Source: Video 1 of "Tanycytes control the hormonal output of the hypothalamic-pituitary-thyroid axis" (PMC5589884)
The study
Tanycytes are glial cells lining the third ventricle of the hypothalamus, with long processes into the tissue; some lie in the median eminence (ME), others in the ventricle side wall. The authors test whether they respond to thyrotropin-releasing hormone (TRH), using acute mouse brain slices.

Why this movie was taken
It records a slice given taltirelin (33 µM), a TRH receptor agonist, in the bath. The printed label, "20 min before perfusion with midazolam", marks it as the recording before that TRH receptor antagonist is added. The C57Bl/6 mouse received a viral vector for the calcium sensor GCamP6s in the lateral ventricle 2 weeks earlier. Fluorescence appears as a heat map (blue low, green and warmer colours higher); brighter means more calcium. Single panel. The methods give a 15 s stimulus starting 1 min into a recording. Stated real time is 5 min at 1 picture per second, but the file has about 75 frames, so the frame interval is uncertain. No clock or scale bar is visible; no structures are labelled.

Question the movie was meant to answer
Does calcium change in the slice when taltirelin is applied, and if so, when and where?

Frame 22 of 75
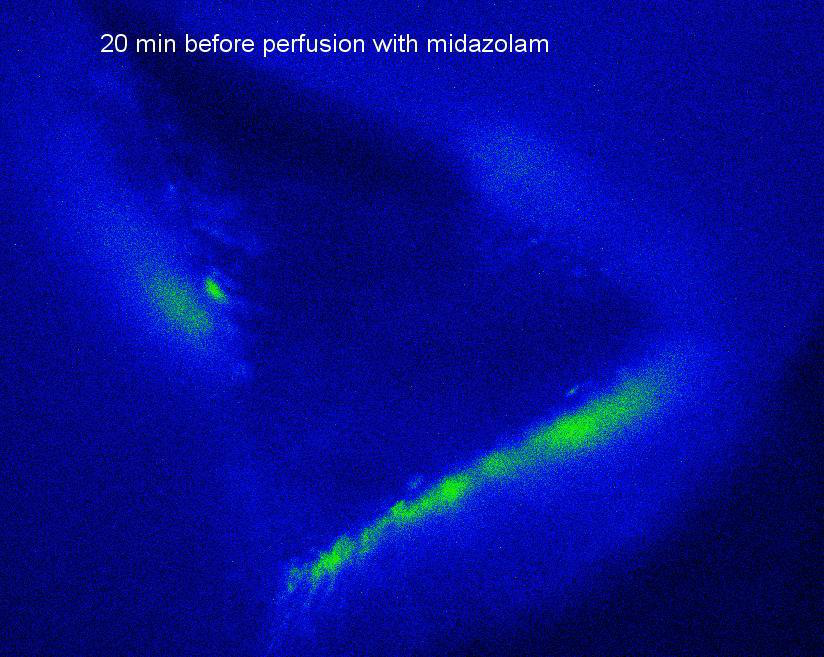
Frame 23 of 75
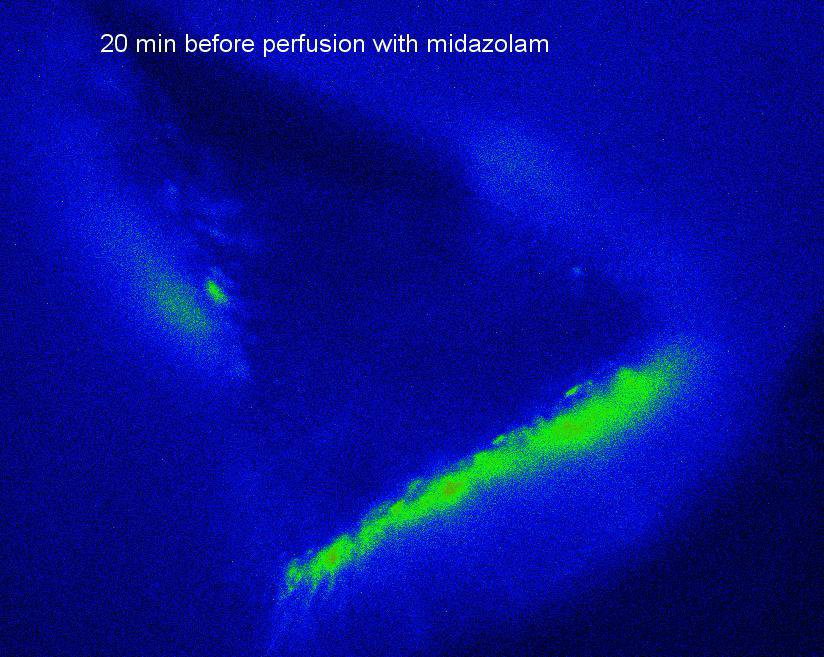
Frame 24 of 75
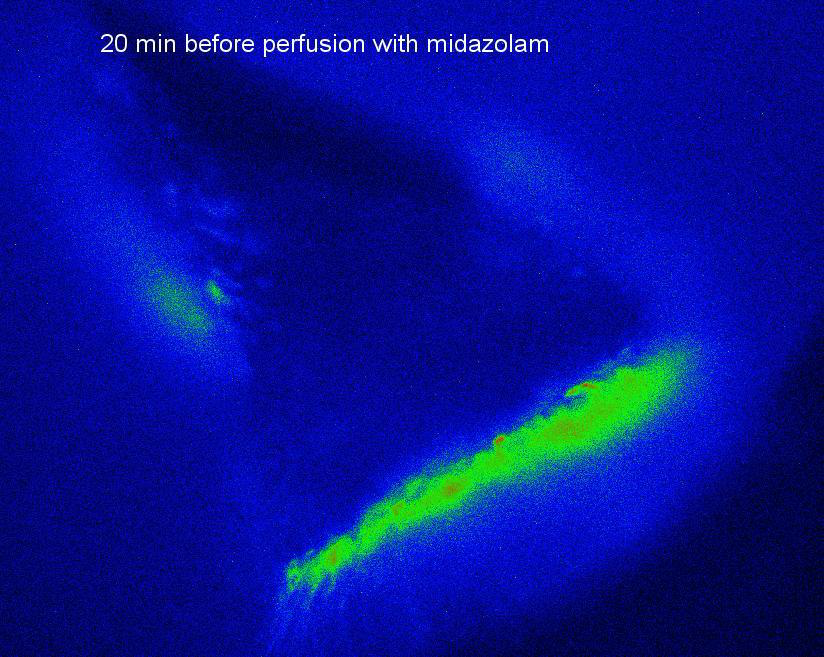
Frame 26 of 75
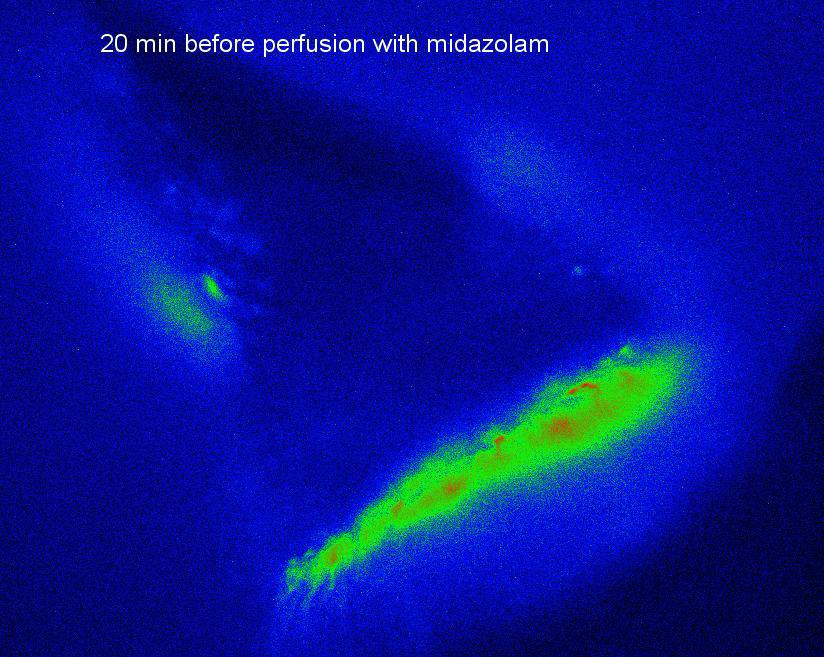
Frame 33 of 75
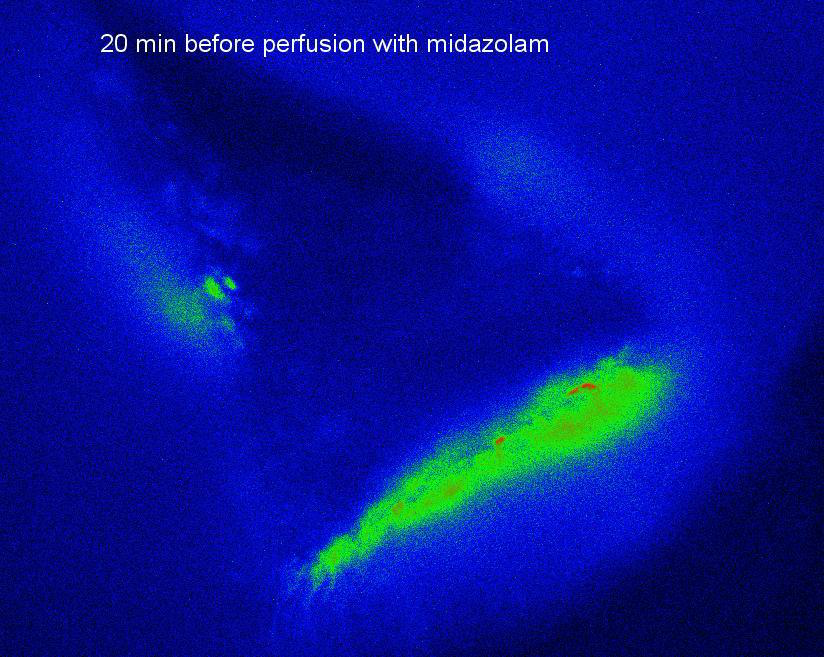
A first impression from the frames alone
Floor lining may bulge reversibly into the ventricle during the calcium response and relax later than the calcium. Seen: the responding layer is a thin strip at frame 22. By frame 26 it extends well into the cavity, while its tissue-side edge moves little. As calcium falls (about frames 43-55), a faint dome-like outline formed by the arm and its limb still stands on the cavity side. By frames 58-59 this is gone and the margin again looks like the resting spotted band. Small resting landmarks along the floor sit at nearly the same positions before and after, so slow drift of the slice does not explain the outline. Inference: tanycytes may swell, or push out apical protrusions, as calcium rises, as calcium-driven volume or cytoskeletal change could do. The simpler reading is that fixed apical structures are visible only while their sensor is bright. An outline that outlasts most of the calcium signal is the reason for a second look.

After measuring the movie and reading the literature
Apparent floor bulge is mostly staggered calcium lighting
In one brain slice the ventricle floor seems to swell when a TRH-like drug raises calcium, but every landmark patch that could be followed on its cavity side stayed within about 2 pixels at the peak, so most likely tissue already there lights up later than its neighbours and fades where it stands.

Three things stand against or limit this reading. The dome limb could not be detected before the drug in any of 3 movies, although the same test found the arm in all 3. Only 11 of 20 cavity-side patches could be followed at the peak over the two strong responses, none in the left-centre floor. And no calcium-insensitive label exists here, so the decisive test cannot be run.

When taltirelin reaches this slice, the median eminence floor brightens first as a thin strip, then the bright area extends 25-33 px toward the ventricle. The washout movie of the same slice repeats it. The first reader asked whether the floor swells.

Where it can be tested, it does not. In the broad corner segment the resting edge is at 68 px, the peak edge at 69 and the later edge at 66; after washout 72, 69 and 73. The strip of frame 22 is only the first part of the layer to light. All 11 usable cavity-side patches moved 2 px or less at the peak, while an artificial 8 px shift read as 6-9. The arm stayed at 53.6, 54.3 and 53.2 px at rest, peak and after. One spot and a few deeper patches did shift outward by 2-4 px, and some matches failed outright; these are too small, or too unreliable, to make the 25-33 px spread.

Nor does anything retract. The dome's outer edge stays at 74-75 px from frame 26 to 55 while its signal falls from 93 to 4. The dome outlasts the strip to the eye because a few apical structures hold calcium longest. After washout the outer zone also fades 1-3 frames late.

What is left is timing. In 2 of 2 strong responses the strip rises near frame 22, the arm next and the limb last, near frame 25. The drug label lasts 5 frames for a stated 15 s, and 75 frames for 5 min, so the interval is 3-4 s. Slower drug arrival, weaker drive, deeper tissue or cell-to-cell spread could each cause the lag; none was tested.

The mid floor is the weak point: its peak edge lies 15-21 px beyond the resting half-edge. Local or out-of-plane swelling keeps about 8%.

The source measures one region over the whole layer and shows endfoot enlargement an hour after stimulation (Figs 3, 5), a different end of the cell. In one slice, the bulge is best treated as an appearance made by staggered calcium onset.

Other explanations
Reversible apical swelling (about 0.08). For: the 15-21 px extra edge in the mid floor, no detected limb before the drug (0 of 3), and S3 and a few strip patches outward by 2-4 px. Against: resting edge equals peak edge in the broad segment, 11 of 11 usable cavity-side patches at 2 px or less, no inward edge motion. Not excluded: out of plane, below about 2 px, or at s=40-160 where nothing could be tracked.

Blur or scatter from the bright strip alone (about 0.05). For: wide-field glow. Against: it would rise with the strip, yet the outer zone lags 2-3 frames in 2 of 2 strong responses. It probably adds to the extent.

Slice drift or focus change (about 0.02). Against: side-wall drift 1 px or less. A slow inward drift of 0-5 px of some patches is seen late, opposite in sign to a bulge.

Display threshold: the colour step exaggerates the growth, but per-pixel rise times differ too.

Cause of the late zone, all untested: slower drug arrival, weaker receptor drive, cell-to-cell calcium spread.

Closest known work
Nearest opened: PMC5589884 (the source). Same movies and same ME-selective response; its shape change is of endfeet after 1 h (Figs 3, 5), a different end of the cell and time scale. PMC7818493 (opened, passages): static protrusions and swellings on tanycyte processes and endfeet, without calcium. PMC6603095 (opened, passages): review of tanycytes and TRH flux, no fast apical swelling in the passages returned. PMC6275304 and PMC10033832: search entry only, not opened. Nine searches at most returned these; none described fast apical bulging. Left as new: only a 2-3.5 frame onset lag toward the cavity, in one slice, cause untested.

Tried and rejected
Calcium-change edge alone: cannot tell motion from late onset. S1 and S4 as landmarks: they jump to neighbouring peaks or window edges. S3: shifts 2-4 px outward at the peak, partly at the window edge, kept as evidence against. Strip patches at +8 to +12 px, correlation 0.39-0.55 (and one -11 at 0.35): at or near the search limit, next to patches at 0 to 3, treated as mismatches but not disproved. Pre-drug limb search, both templates, 3 movies: null; my earlier weak positive in movie 3 (0.16 against 0.12) did not survive the stricter null. A check was empty.

